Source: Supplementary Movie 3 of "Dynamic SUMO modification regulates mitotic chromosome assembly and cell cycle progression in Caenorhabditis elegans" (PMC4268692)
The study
The authors film the first division of living one-cell C. elegans embryos, deplete enzymes that attach SUMO to other proteins or remove it, and follow SUMO and the chromosomes.

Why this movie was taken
It is the ubc-9(RNAi) condition, to be compared with an untreated embryo carrying the same markers. UBC-9 is the enzyme (E2) that conjugates SUMO to its targets; here it is depleted by feeding the mothers RNAi bacteria. Two panels show the same embryo in greyscale. Left: mCherry-SUMO, the processed, conjugatable form of the worm's only SUMO (SMO-1). Right: GFP-H2B, a histone that marks chromatin. The area below the grey bar is empty. Widefield DeltaVision microscope, one image every 10 s, 40 frames (about 6.5 min). No clock or scale bar is visible in the frames supplied.

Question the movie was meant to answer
When UBC-9 is depleted, where is tagged SUMO during the first division, how does its signal change over time, and how does it compare with the chromatin signal?

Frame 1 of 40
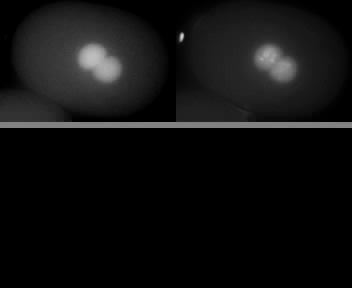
The one-cell worm embryo is about to enter its first mitosis, with the egg and sperm pronuclei pressed together near the cell's middle. Each carries one parental genome, and normally centrosomes and microtubules bring the pair together, centre and rotate it, and build the spindle once the nuclear envelopes become permeable. GFP-H2B resolves into bright clumps in one pronucleus and looks smoother in its partner, so chromosomes are condensing, which fits prophase; the smoother look may only mean that the partner lies out of focus.

SUMO is attached to target proteins by an E1–UBC-9 (E2) relay, often helped by E3 ligases, and proteases remove it again. In other work on worm embryos, conjugated SUMO associates with mitotic chromosomes and the spindle midzone. Depleting UBC-9 therefore asks which localization needs conjugation.

At this stage mCherry-SUMO is concentrated in both pronuclei well above the cytoplasm, yet it fills them smoothly and does not pick out the H2B clumps. Nuclear enrichment thus persists under the depletion, probably as a largely free, soluble pool, although residual UBC-9 activity cannot be excluded. The test comes at envelope breakdown: a soluble pool should disperse, while SUMO bound to chromosomes should stay with them.

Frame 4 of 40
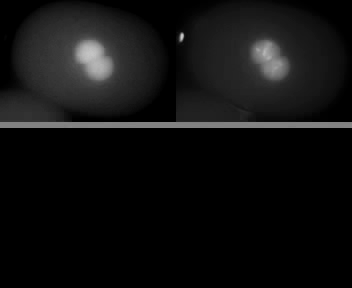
The pronuclear pair is centring and rotating while its chromosomes condense. Over about 30 s the two pronuclei shift toward the middle of the egg, and the line joining them swings closer to perpendicular to the egg's long axis. In other work, dynein pulling on microtubules from the two centrosomes, which sit on either side of the pronuclear junction, drives this movement. The swing would therefore bring the unlabelled centrosomes closer to the long axis, ready for a lengthwise spindle, so this machinery apparently still works under UBC-9 depletion.

GFP-H2B now forms short bright threads in one pronucleus and a fainter streak in its partner, so both genomes are condensing; the partner's earlier smoothness was not a lack of condensation, though focus may still affect how sharp it looks.

mCherry-SUMO stays high and even in both pronuclei and does not follow these threads. That still favours a soluble nuclear pool, and its retention suggests the nuclear envelopes remain a working barrier.

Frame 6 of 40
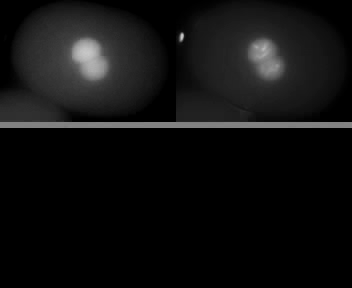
The embryo is still in prophase, bringing its pronuclei to the centre while their chromosomes continue to condense. Over these 20 s the pair drifts a little further to about the middle of the egg, and its joining line turns a few degrees more, though it remains oblique to the long axis. Centration is therefore nearly done while rotation is still incomplete, consistent with continued pulling by the unlabelled centrosomal microtubules.

GFP-H2B threads now stand out in both pronuclei, with the partner showing several short pieces, so the two genomes are probably condensing on a similar schedule.

mCherry-SUMO remains smooth and nuclear. Because H2B threads resolve in the same nuclei, defocus alone is unlikely to explain the missing SUMO pattern, but a bright soluble pool could still hide a small chromosome-bound fraction. Neither pronucleus visibly leaks SUMO into the cytoplasm, so the envelopes still appear to be effective barriers.

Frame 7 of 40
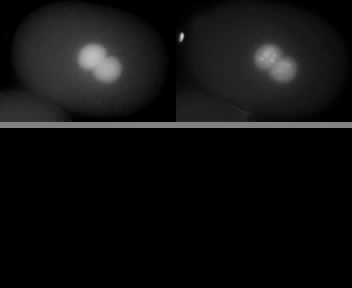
This frame records no new state of the embryo, because it repeats the first frame exactly in both channels. The pronuclear pair appears to leap back about one-sixteenth of the egg's length, and its joining line to swing by more than 20° toward the long axis. Both are simply the starting position shown again. A real reversal of this size in 10 s would also have to return every H2B clump, the polar body and the neighbouring embryo to precisely where they began, which no cellular movement could do.

The embryo's last recorded state is therefore still late prophase: the pair lies close to the middle of the egg with its joining line oblique, both genomes are condensing, and mCherry-SUMO is evenly held inside both pronuclei. Nothing here shows unbalanced pulling, rocking, chromosome decondensation or a change in the nuclear barrier. The repeat may stand in for a lost image or be an extra one, so the true time from the previous state to the next image is either 10 or 20 s.

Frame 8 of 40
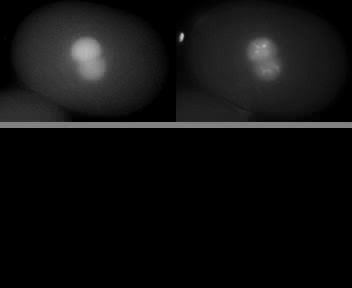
The pronuclear envelopes are probably starting to leak while the pair finishes centring and rotating. Relative to the last real prophase image, 10–20 s earlier, the pair drifts only about 1% of the egg's length, and its joining line turns about 8° further toward perpendicular. Centration is thus essentially complete, and rotation continues in the direction it has held since the start, as expected from steady pulling on the unlabelled centrosomes.

GFP-H2B resolves into bright dots in one pronucleus and short threads in its partner, so both genomes are condensed. The diffuse H2B haze around them dims.

mCherry-SUMO still fills both nuclei without picking out those chromosomes, but its excess over the cytoplasm falls by roughly an eighth in one and almost a quarter in the partner. Tilting or defocus could dim the nuclei, but the cytoplasm also brightens by a few per cent in both channels, after staying flat or falling through prophase. That favours escape of soluble SUMO and unbound histone. In other work on this zygote, loss of the central nuclear-pore proteins breaks the permeability barrier [PMC10355831], while the unequal fall here suggests that the partner leaks slightly earlier, though focus may contribute. One image is a weak basis for timing; a continued fall would confirm permeabilization.

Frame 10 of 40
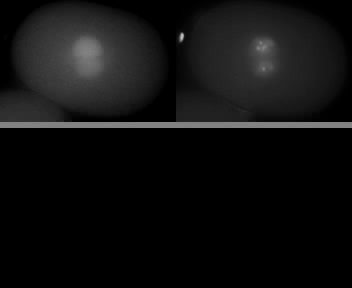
The pronuclear envelopes are becoming permeable, marking the passage from prophase into prometaphase. Over 20 s mCherry-SUMO falls steadily in both pronuclei, to about half its excess over the cytoplasm, their edges soften, and the cytoplasm far from them brightens by about 8%. GFP-H2B loses its diffuse nuclear haze and rises in the cytoplasm too, while its condensed dots stay distinct. Soluble protein is therefore probably escaping while chromosome-bound histone remains, which confirms the leak suspected in the previous frame. Defocus or bleaching alone would not readily spare the H2B dots and raise cytoplasmic SUMO.

In other work on this zygote, mitotic kinases dismantle the nuclear pores first, while the lamina and envelope remnants persist around the spindle until about anaphase [PMC10355831]. That would explain why the residual SUMO still outlines two nuclei.

As SUMO drains, no pattern matching the chromosomes emerges, strengthening the case for a mostly unbound pool; a weak bound fraction could still be hidden. The two genomes remain separate, and their joining line turns roughly 15° closer to perpendicular to the long axis, so the rotation that began in prophase is still going on as the barrier fails.

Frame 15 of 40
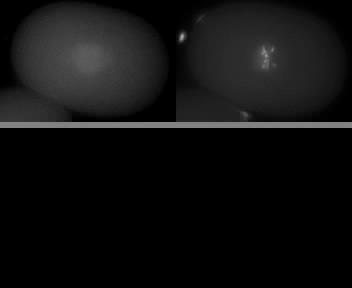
The embryo has moved through prometaphase, and the parental chromosomes are gathering on what is probably one spindle. GFP-H2B stays in two groups for about 40 s, then in the last 10 s they meet in a narrow cluster lying across the egg's long axis, with a few chromosomes still outlying. The unlabelled spindle is therefore probably lengthwise, so the earlier rocking did not prevent alignment. Chromatin spots appearing at the periphery suggest a focus shift, which may add to the sharpness.

mCherry-SUMO drops fastest in the first 20 s, then levels off, while its two lobes merge into one faint round patch. This patch is much wider than the chromosomes and does not trace them, as expected if most SUMO was soluble. Its persistence means dispersal is incomplete: envelope and ER remnants may slow exchange, or the spindle region may exclude yolk and organelles and so hold more soluble protein. In other work, free tubulin also accumulates there. Weak spindle binding remains possible.

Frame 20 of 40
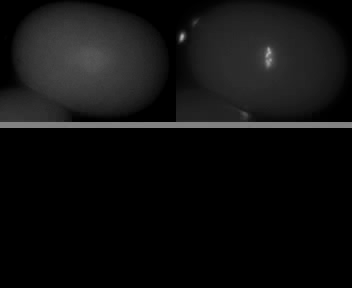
The embryo is gathering its chromosomes into a metaphase plate, and the sister chromatids have not yet separated. Congression is quick: the outlying chromosomes join the cluster within about 20 s, then GFP-H2B holds as one narrow bar across the egg's long axis for the next 30 s. Spindle microtubules and motors probably balance forces on the chromosomes here while the checkpoint monitors attachment. The plate is still knobbly, so alignment is not finished. The untreated embryo's plate is similarly irregular while it forms, so this need not reflect UBC-9 loss.

mCherry-SUMO forms no matching bar. Its broad central patch keeps fading into the cytoplasm, probably through further exchange of a soluble pool, with bleaching a possible contributor. At the chromosomes it exceeds its immediate surroundings by only about 3–4%, no more than the rounded haze itself would give. In the untreated embryo, SUMO begins to pick out the chromosomes as they congress, then sharpens into a bright plate. Its absence from this sharply focused H2B bar is therefore the strongest evidence yet that chromosome enrichment needs UBC-9. A weak bound fraction could still lie below detection.

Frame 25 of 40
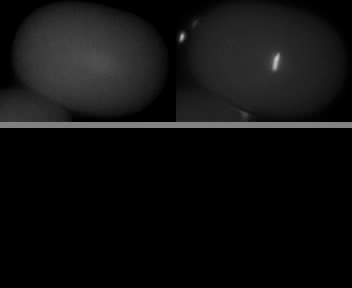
The embryo completes chromosome alignment and shifts its spindle off centre. The GFP-H2B plate changes from knobbly to zigzag, then to a compact, straight bar. Spindle forces are probably bringing the chromosomes into register. No gap splits the bar, so sister separation is not yet visible.

After about 10 s nearly in place, the plate travels steadily about one-seventeenth of the egg's length away from the presumed polar body, while tilting about 10° more squarely across the long axis. This fits posterior displacement: in other work, cortical GPR-1/2–LIN-5–dynein pulls harder from the posterior, preparing an unequal division. That polarity output apparently survives UBC-9 depletion.

mCherry-SUMO still forms no plate: at the chromosomes it stays within about 2–4% of its surroundings, whereas in the untreated embryo SUMO at the compact plate reaches about 1.7 times its surroundings. The faint haze dims further, shifts with the spindle and lengthens slightly along its axis, suggesting soluble protein in the spindle region rather than chromosome binding.

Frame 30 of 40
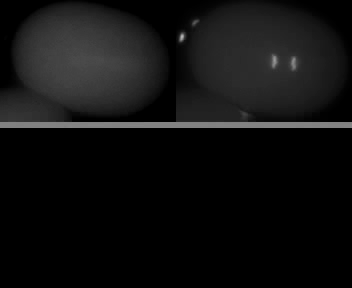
The embryo has entered anaphase. Within 10 s of frame 25 the plate splits into two parallel GFP-H2B bars, each dimmer than the plate, as expected when sister chromatids part. Separase has presumably cut cohesin after APC/C activation. The sets separate at about 3% of egg length per 10 s at first, slowing to about half that, and reach about one-eighth of its length. No bridge or lagging chromatin is visible between them, so gross segregation works under UBC-9 depletion.

The posterior set does most of the travelling while the anterior set stays nearly in place, so the spindle elongates as it shifts posteriorly. The line joining the sets swings by about 15° back and forth between frames. This matches known anaphase rocking from alternating cortical dynein pulls, though 10 s sampling barely resolves it.

mCherry-SUMO visibly marks neither set. In the untreated embryo with the same markers, SUMO stays clearly on both sets at this stage, so that association appears to need UBC-9. There is no distinct SUMO band between the sets either, only a very faint haze stretched along the spindle axis, probably soluble protein. The missing band is a weaker clue: midzone SUMO is clear in some embryos of the study, but not in that matched one.

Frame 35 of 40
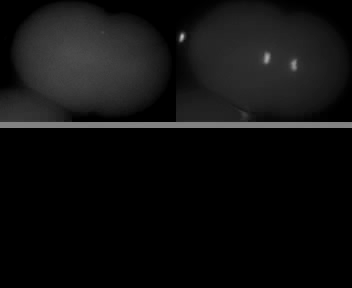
The embryo moves into late anaphase and begins cytokinesis. The cell outline flattens about 10–20 s into the interval and then indents into a clear notch, deeper so far on one side. RhoA-driven actomyosin, cued by the unlabelled spindle midzone and asters, probably drives it. The furrow lies over the gap between the chromatin sets, about 60% of the way from the presumed anterior, so posterior displacement is becoming an unequal division despite UBC-9 depletion.

The GFP-H2B sets keep separating, but more slowly, to about 18% of egg length. The anterior set now does most of the moving while the posterior set nearly stalls, the reverse of before. Rocking subsides after an initial swing, leaving the line between the sets close to the egg's long axis. Both sets shorten into compact masses, with no bridge visible.

mCherry-SUMO still marks neither chromatin nor midzone distinctly, and its spindle haze is now barely distinguishable. In the untreated embryo with the same markers, SUMO remains visible on both sets at this separation. A tiny SUMO dot near the furrow has no H2B counterpart and remains unexplained. No nuclear SUMO re-accumulation is visible, so import-competent nuclei have probably not yet re-formed.

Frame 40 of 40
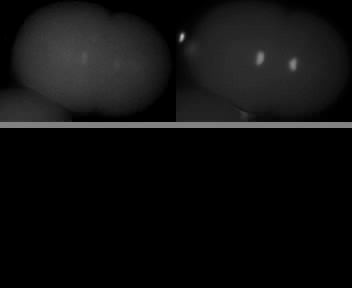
The embryo enters telophase and starts rebuilding two nuclei that take up SUMO again. For about 20 s mCherry-SUMO shows no clear spot. A barely detectable signal then appears at about 30 s, and within 10 s both chromatin masses carry one. The two rise almost together, but the anterior strengthens faster and is nearly twice as bright by the end. Each coincides with GFP-H2B. Bleed-through is unlikely, because the brighter metaphase plate gave no SUMO signal. New envelopes and pores are probably importing the soluble pool. The nuclei are still too compact to tell filling from chromatin binding, so residual conjugation remains possible. In the untreated embryo, by the same time after chromatid separation, SUMO at the chromatin already exceeds twice its surroundings, against about 1.1–1.2 times here, so its return may be late or weak.

Both H2B masses swell and dim, consistent with early decondensation. The anterior set moves a further 4% of egg length while the posterior stays nearly still, widening the gap to about 22%. The furrow deepens on one side, but cytokinesis is incomplete. A blurred H2B spot inside the anterior end is probably the second polar body.

Under UBC-9 depletion, then, tagged SUMO is nuclear before mitosis, disperses without visibly marking chromosomes or midzone, and returns as nuclei re-form.

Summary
SUMO is attached to proteins by UBC-9 and removed by proteases, so its location can reflect conjugation or passive nuclear retention. From 0 to about 60 s, the pronuclei centre and rotate steadily as chromosomes condense, while mCherry-SUMO fills both nuclei smoothly. Frame 7 is an exact repeat of frame 1 and reports no event; later times may be off by about 10 s.

At roughly 70–90 s the envelopes become permeable, and soluble SUMO and H2B escape together. Chromosomes from both parents gather by 140 s and form a compact, posteriorly shifting plate by 240 s. Sister chromatids part at about 250 s; the spindle elongates and rocks. A furrow forms from about 300 s at about 60% of egg length, so division will be unequal, though it is unfinished at 390 s. SUMO returns faintly to the re-forming nuclei at about 370–390 s.

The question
With UBC-9 depleted, tagged SUMO is nuclear in prophase but does not follow the condensed H2B (frames 1–6). It disperses at envelope permeabilization (frames 8–15), leaving a broad, fading haze around the spindle. It forms no band on the plate (frames 20–25), the separating sets or the midzone (frames 26–35), although H2B is sharp. Weak signals then coincide with both chromatin masses (frames 38–40), probably through import.

The untreated embryo with the same markers also has strongly nuclear SUMO that largely disperses at permeabilization, so those steps do not distinguish the conditions. It differs afterwards: SUMO rises on the congressing chromosomes to about 1.7 times its surroundings at the plate, and stays on both anaphase sets. Here the plate is only about 1.03 times its surroundings. Visible chromosome enrichment therefore appears to need UBC-9. The midzone is less clear, because that untreated embryo lacks a distinct band there, although other embryos of the study have one. One embryo per condition, different display settings, no depletion measurement and a possible hidden bound fraction limit the conclusion.

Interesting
First, SUMO's return is weak. At 120–140 s after chromatids part it is about 1.1–1.2 times its surroundings, against more than twice in the untreated embryo. Import may be delayed, or early telophase SUMO may normally be conjugated on chromatin. Confidence is low to moderate. A nucleoporin marker, an import reporter and longer movies of many embryos would test this. The anterior signal ends brighter than the posterior, which focus could explain.

Second, after nuclear release, SUMO lingers as a haze that stretches and moves with the spindle. The untreated embryo has a central patch too, so this probably does not depend on depletion. Membranes may slow its exchange, or organelle exclusion may enrich soluble protein, as proposed for tubulin in worm oocytes [PMC11222656]. I am fairly sure of the haze, unsure of its cause. Free mCherry, a non-conjugatable SUMO and FRAP would distinguish these from weak spindle binding.

Third, alignment, segregation without visible bridges, and spindle displacement all proceed without visible chromosomal SUMO. The time from SUMO release to anaphase, about 170 s, is not longer than in the untreated embryo. Such enrichment may be dispensable for gross first division, or residual conjugation may suffice. Confidence is moderate for the outcome, low for dispensability. SUMO blots, rapid UBC-9 degradation and embryo survival would test it.

